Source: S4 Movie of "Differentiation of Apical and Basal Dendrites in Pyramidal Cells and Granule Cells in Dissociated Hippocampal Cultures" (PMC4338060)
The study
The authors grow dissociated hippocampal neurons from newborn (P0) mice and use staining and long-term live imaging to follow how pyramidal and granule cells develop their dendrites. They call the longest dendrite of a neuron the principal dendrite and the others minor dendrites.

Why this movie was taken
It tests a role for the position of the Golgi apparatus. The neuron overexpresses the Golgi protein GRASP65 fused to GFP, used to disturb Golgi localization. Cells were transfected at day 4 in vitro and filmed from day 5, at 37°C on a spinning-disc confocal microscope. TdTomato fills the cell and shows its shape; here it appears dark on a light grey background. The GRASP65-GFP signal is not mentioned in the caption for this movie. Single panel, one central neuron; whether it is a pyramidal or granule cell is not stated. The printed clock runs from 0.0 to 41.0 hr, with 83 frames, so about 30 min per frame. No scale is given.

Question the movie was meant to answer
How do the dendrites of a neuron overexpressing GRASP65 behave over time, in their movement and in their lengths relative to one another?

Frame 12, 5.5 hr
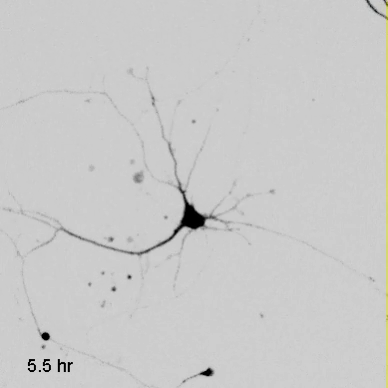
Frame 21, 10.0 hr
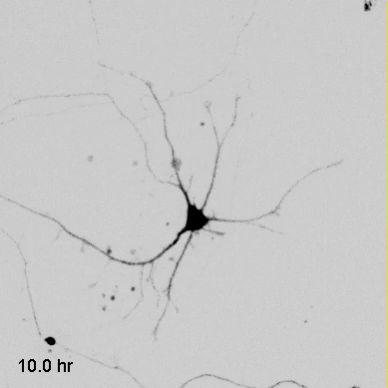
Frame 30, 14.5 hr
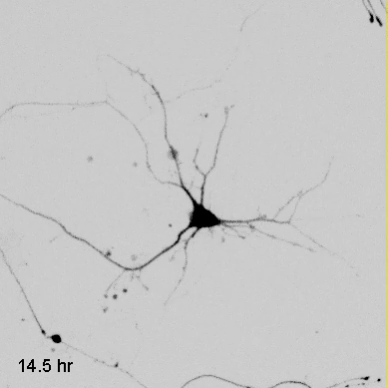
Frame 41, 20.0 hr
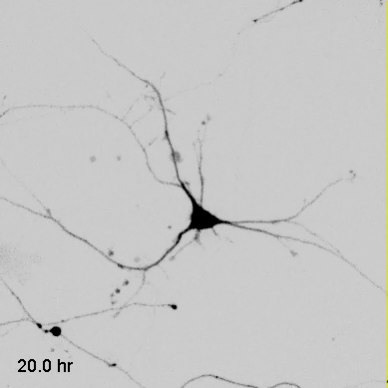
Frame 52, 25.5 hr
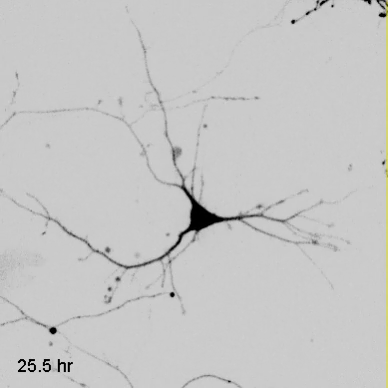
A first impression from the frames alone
Successive outgrowths appear to reuse the same outer route. Seen: a slender process reaches the edge at about 3.5-5.5 hr and withdraws. Later outgrowths of the lower neurite run out at about 16.0, 20.0-23.0, 31.5-32.5 and 36.0 hr, with full or partial withdrawals between, and most leave the field at nearly the same place. The late outgrowth at 41.0 hr takes a higher course, so reuse is not absolute. Inference: a withdrawn tip may leave a trail, such as retraction fibres, adhesion remnants or secreted matrix, that guides the next one, giving a minor dendrite a memory of where it has been. Unlabelled cells or axons on the substrate could also act as a fixed track.

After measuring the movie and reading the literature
A neuron's arm returns to one spot
In one cultured neuron filmed for 41 hours, an arm came back to nearly the same point at the picture's edge, but only one of the two returns made after it had clearly vanished grew along the old line, so a straight course, a hidden neighbouring cell or chance explain it as well as any memory of the path.

Against the idea first: of two returns made after the outer line was demonstrably empty, one followed the old line and one did not, and the one that did ran nearly straight. A guiding trail was not tested and cannot be in this movie.

What is seen is a recurring exit in one arm of one neuron. Five of six arrivals at the edge column, between 3 and 36 h, lie within 7 px; the last, at 41 h, is about 30 px higher. One of the five is only a regrowth after partial withdrawal.

The route is less constant than the exit. The second outgrowth (B, ~14-16 h) keeps within about 3 px of the first. The next (C, ~30 h) grew about 10 px lower and its shaft lay on the old line only after its tip had left the field. The one at 36 h (D) ran up to 16 px below. A side branch at 25-28 h went its own way. At x=350, one of six later outgrowths or side branches arrives within 3 px of the first.

Some withdrawals are incomplete. A faint thread still reaches outward while the thick tip has fallen back, and at frames 9-12 the tip advances along it; before D a thread persists to frame 70. But no thread is detectable on the outer line before B (frames 19-29) or before C (frames 57-61), with a measure that readily finds the thin process. Leftover threads therefore do not explain every return.

For B, the inner course alone predicts the exit (286.6 against 287). That does not work for C, D or E, missed by roughly 15-45 px; C and D bend towards the common exit, which suggests, without showing, a target or fibre there. A labelled neighbour stood just above that exit in the first 3 h, and most cells in such cultures are unlabelled. E, however, abandoned the exit.

The other movies cannot decide it: control somata move, and one of two control cells at DIV 4 regrew its main arm in roughly the same direction. The paper describes growth and retraction but no routes; Fig 7F shows this cell at five times only, Fig 5 the control cells.

Regrowth along retraction fibres is already known, and footprint memory is known for migrating cells. What is left as new is a single branch returning along an emptied line, which one event cannot separate from straight growth or chance.

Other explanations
Self-laid trail acting after complete loss, about 8%. For: B, 1 of 2 returns with an empty outer line, follows A within ~3 px. Against: C, the other, grew ~10 px off; D, E and the side branch also left the line; B is straight; no trail is imaged.
Unlabelled axon, glial process or cell as a fixed track or target, about 30% (part of the mixture). For: mostly unlabelled, dense culture. Against: C and D depart from the line mid-way (so a target fits better than a track), E leaves both; no channel shows it.
Chance and selection, about 15%. This arm was picked because it recurs, and only outgrowths reaching the edge are counted. If exits scattered with SD ~11 px, five within 7 px has P~0.009, but arrivals are not independent; two further hits within 3 px has P~0.03-0.09 for SD 6-11.
Drift or display artefact, <5%: the upper arm holds still while the lower exit slides.
GRASP65 effect, <5% and untested: one treated cell, no matched control for this event.

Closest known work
PMC3705140 (opened, passages): nearest. Its introduction lists, after collapse and retraction, 're-growth along neurite remnants (retraction fibers)', outgrowth in a new direction, or both, beside a citation of Halloran and Kalil 1994 (not read). Same: advance along a leftover thread and also regrowth elsewhere. Differs: NG108-15 cells, fast collapse. Left as new: only one dendrite branch returning along an emptied line, unexplained.
PMC8257581 (opened, passages): migrating cells leave long-lived footprints that determine their later path. Same: the memory principle. Differs: whole cells, tested on conditioned substrates.
PMC6890775 (opened, passages): light-induced neurite retraction and regrowth; passages give lengths and probabilities, not path reuse.
PMC10431708 (abstract only): fibroblast membrane tracks steer cancer cells.
PMC4805541 (abstract only): fluctuating outgrowth of competing neurites.
Seven searches gave no paper measuring dendrite route reuse after full withdrawal; this is a limited search.

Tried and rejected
Tests the memory claim needs: (a) outer line empty before return: run, passed for B and C, confounded for D and E. (b) return follows the old line: passed for B, failed for growing C, D, E. (c) overlap beyond a straight course: B fails to exceed it. (d) other cells: not possible at this precision. (e) phase contrast, membrane dye, trail removal: cannot be run on this movie.
Rejected methods: minimal-cost tracing cuts corners near brighter arms, so column ridges were used; debris as drift markers; the first residual test at frames 51-61, which included inner segments with other branches, replaced by; S3 ring maps for pixel-level comparison; scatter simulation kept only as a rough guide.

